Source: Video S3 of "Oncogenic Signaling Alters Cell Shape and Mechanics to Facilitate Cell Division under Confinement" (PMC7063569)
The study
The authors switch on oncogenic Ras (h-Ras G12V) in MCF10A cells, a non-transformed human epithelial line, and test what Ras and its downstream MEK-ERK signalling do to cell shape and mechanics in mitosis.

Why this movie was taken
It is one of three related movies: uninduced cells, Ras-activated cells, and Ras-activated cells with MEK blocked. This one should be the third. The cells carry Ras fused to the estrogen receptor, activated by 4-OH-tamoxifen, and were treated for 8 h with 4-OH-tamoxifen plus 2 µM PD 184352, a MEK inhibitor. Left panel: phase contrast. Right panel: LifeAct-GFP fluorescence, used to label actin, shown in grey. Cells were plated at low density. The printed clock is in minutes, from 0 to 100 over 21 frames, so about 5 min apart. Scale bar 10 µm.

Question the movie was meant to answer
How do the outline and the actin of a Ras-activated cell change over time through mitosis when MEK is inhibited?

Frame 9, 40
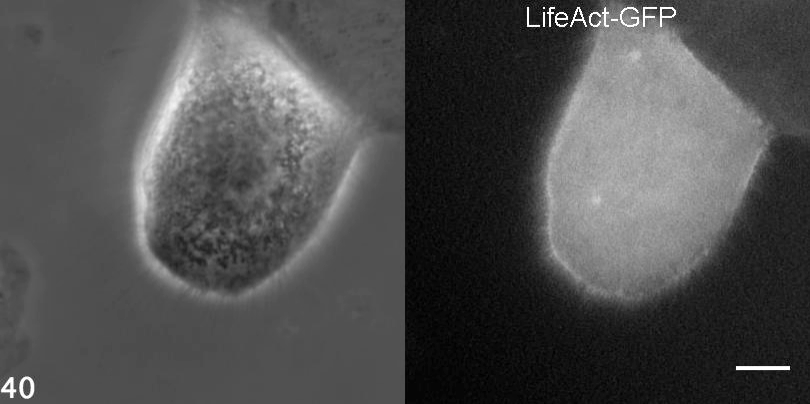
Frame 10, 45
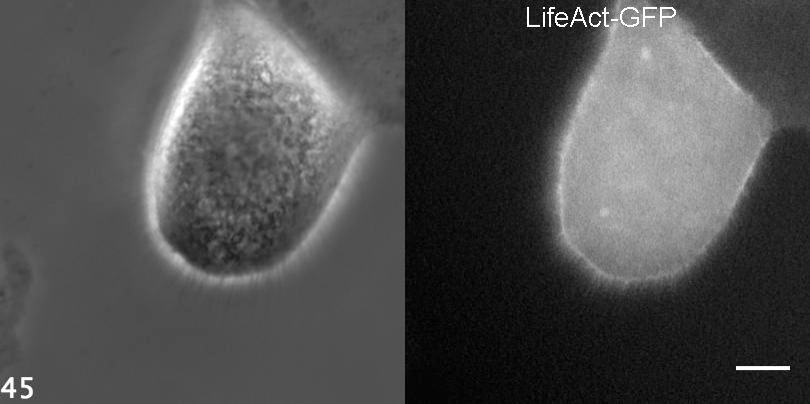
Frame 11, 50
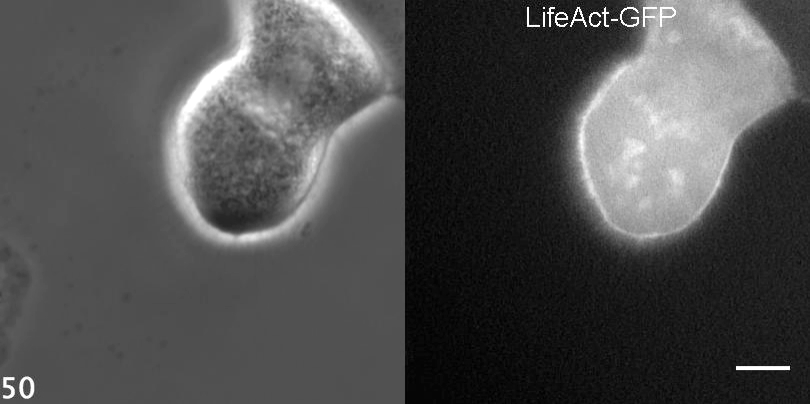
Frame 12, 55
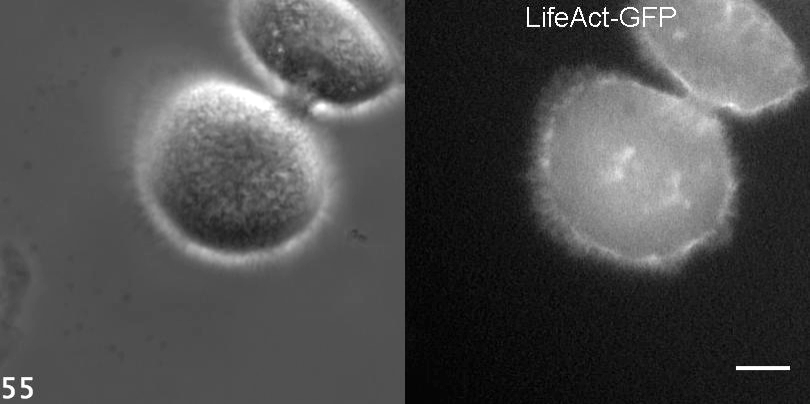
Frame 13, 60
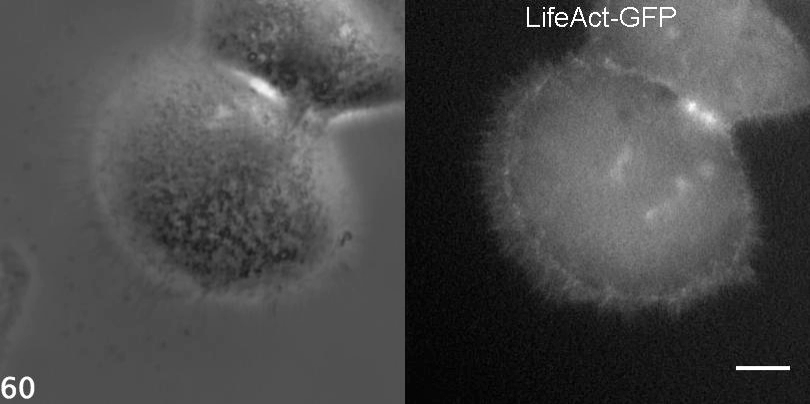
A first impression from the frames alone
Rounding has two phases: it stalls before anaphase, then the free lobe contracts again as the furrow forms. Seen: the free margins retract fast at clock 30-35 and slow to about 2-3 µm per 5 min by 45. The free end then pulls in about 8 µm between 45 and 50 as the furrow appears. At 50 the free lobe loses its obvious retraction fibres and carries the sharpest, brightest LifeAct rim of the movie. The cell is thus most compact locally during cytokinesis, not in the plateau before it. Known: RhoA activity rises and the cortex is remodelled at anaphase. Inference: with MEK presumably blocked, the pre-anaphase contraction is too weak to strip the last adhesions, and an anaphase program less dependent on MEK finishes the job. Alternatives: elongation and pulling by the attached lobe simply shifted the cell body, or volume moved between lobes.

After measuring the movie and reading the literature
Dividing cell shifts sideways; second squeeze unproven
In the one MEK-inhibited cell filmed, the free end jumps inward by about 8 µm as division starts, but the opposite side moves the same way, so much of the jump is the cell shifting towards its neighbour, and whether the free half also contracts depends on the reference line used.

The tests that would settle this claim cannot be run here: there is one MEK-inhibited cell, tethered to a neighbour, with no height, chromosome or myosin signal.

A Ras-activated MCF10A cell with MEK blocked rounds slowly and divides while joined to a neighbour at its upper right. The first reader saw its free end slow and then pull in as the furrow formed, and proposed that an anaphase programme finishes an incomplete rounding.

The jump is real. The free tip retracts 5.4, 5.6, 3.7 and 2.6 µm per 5 min up to clock 45, then 7.9 µm by 50, with 2 px or less of drift. It slows but never stalls. The rim at 50 is sharp and bright, but the interior brightens equally. Loss of retraction fibres could not be confirmed under the phase halo.

Much of the jump is the cell moving. The far corner shifts 7.3 µm and the border with the neighbour advances 12.5 µm the same way. Whether the free half also contracts depends on the reference. With a midplane from two dots that I infer are spindle poles, it lengthens 7%, narrows 16% and loses 4-5% of its area, less than in the interval before. With a line carried along with the corner, it loses 15-20%, more than the 6-11% before, at all four thresholds; a fixed line gives 34-36%. Two of three references thus favour the first reader, although the fixed line ignores the shift. The uninduced and Ras cells lengthen 43-49% and gain area at the furrow frame, so this free half is more compact than plain elongation predicts, though it is sampled earlier in furrowing; by 55 it has expanded.

My best reading is translation towards the neighbour plus the ordinary lengthening and narrowing of anaphase, described in HeLa cells (PMC8490981), at about 60%. A true second contraction gets about 25%. Rounding pressure normally falls at anaphase (PMC7423972). A cause, and any link to MEK, are untested.

No late retraction appears in the other two movies (0 of 2), but those cells are nearly neighbour-free and so not matched. The paper already states that MEK-inhibited cells keep rounding until anaphase; its Fig. 2A prints these frames, Fig. 2B shows no shared late step, and Figs S1-S3 stop at metaphase.

Verdict: a real jump in 1 of 1 cell, partly bodily movement, with the contraction undecided.

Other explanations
1. A true second contraction of the free half adds to the shift (about 25%). For: faster area loss in 2 of 3 references, narrowing by 16%, sharper edge, more compact than S1/S2 at furrowing. Against: vanishes with the pole midplane (-4 to -5%), no relative rim enrichment.

2. Release of last adhesions and passive recoil towards the neighbour (a possible contributor to either, about 30%, not exclusive). Fibre loss is unmeasurable under the halo.

3. Volume moving into the attached lobe, or the free half becoming taller (about 10%). Not testable: no z, lobe leaves frame. Brighter interior at 50 would fit greater height.

4. Stage drift or repeated frames (under 3%): excluded by checks. Focus and thickness do affect rim brightness.

5. A late step that is specifically less MEK-dependent: untested, under 5% supportable from one cell.

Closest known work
Nearest opened: PMC8490981 (passages): HeLa cells leaving mitosis 'elongate along the spindle axis and constrict in width along a perpendicular axis while the cleavage furrow is still being specified'. Same: longer and narrower at furrowing. Differs: HeLa, no MEK inhibitor, no tethering neighbour.

PMC3763371 (passages): Ect2/RhoA drives rounding at entry, then furrowing at anaphase; no second free-edge retraction in passages read.

PMC7423972 (review, passages): at anaphase rounding pressure drops and poles soften, opposite to a late polar contraction.

PMC10104879 (passages): mitotic cells weaken matrix and strengthen cell-cell adhesion; could favour a shift towards a neighbour, not tested there in passages read.

PMC7063569 (source, opened): continued rounding until anaphase under MEK inhibition.

Left as new: only an anecdote, one tethered MEK-inhibited cell jumping towards its neighbour at furrowing.

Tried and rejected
My first draft called the contraction reading unsupported because the free half lost only 4% of its area. A recheck with three reference lines and four thresholds showed that this holds only for the inferred-pole midplane, so the verdict is now 'cannot tell'. Granule matching between frames failed (correlations 0.23-0.43). A threshold track of the neighbour's edge was erratic (210, 146, 144, 172, 138 px at 45-65) and is not used. Automatic dot detection returned mostly rim peaks; dots were picked by eye and agree with listed peaks. Whole-cell area: cropped. Fibre striation: halo confound. Searches found no direct match for a second retraction; only open papers are searchable.

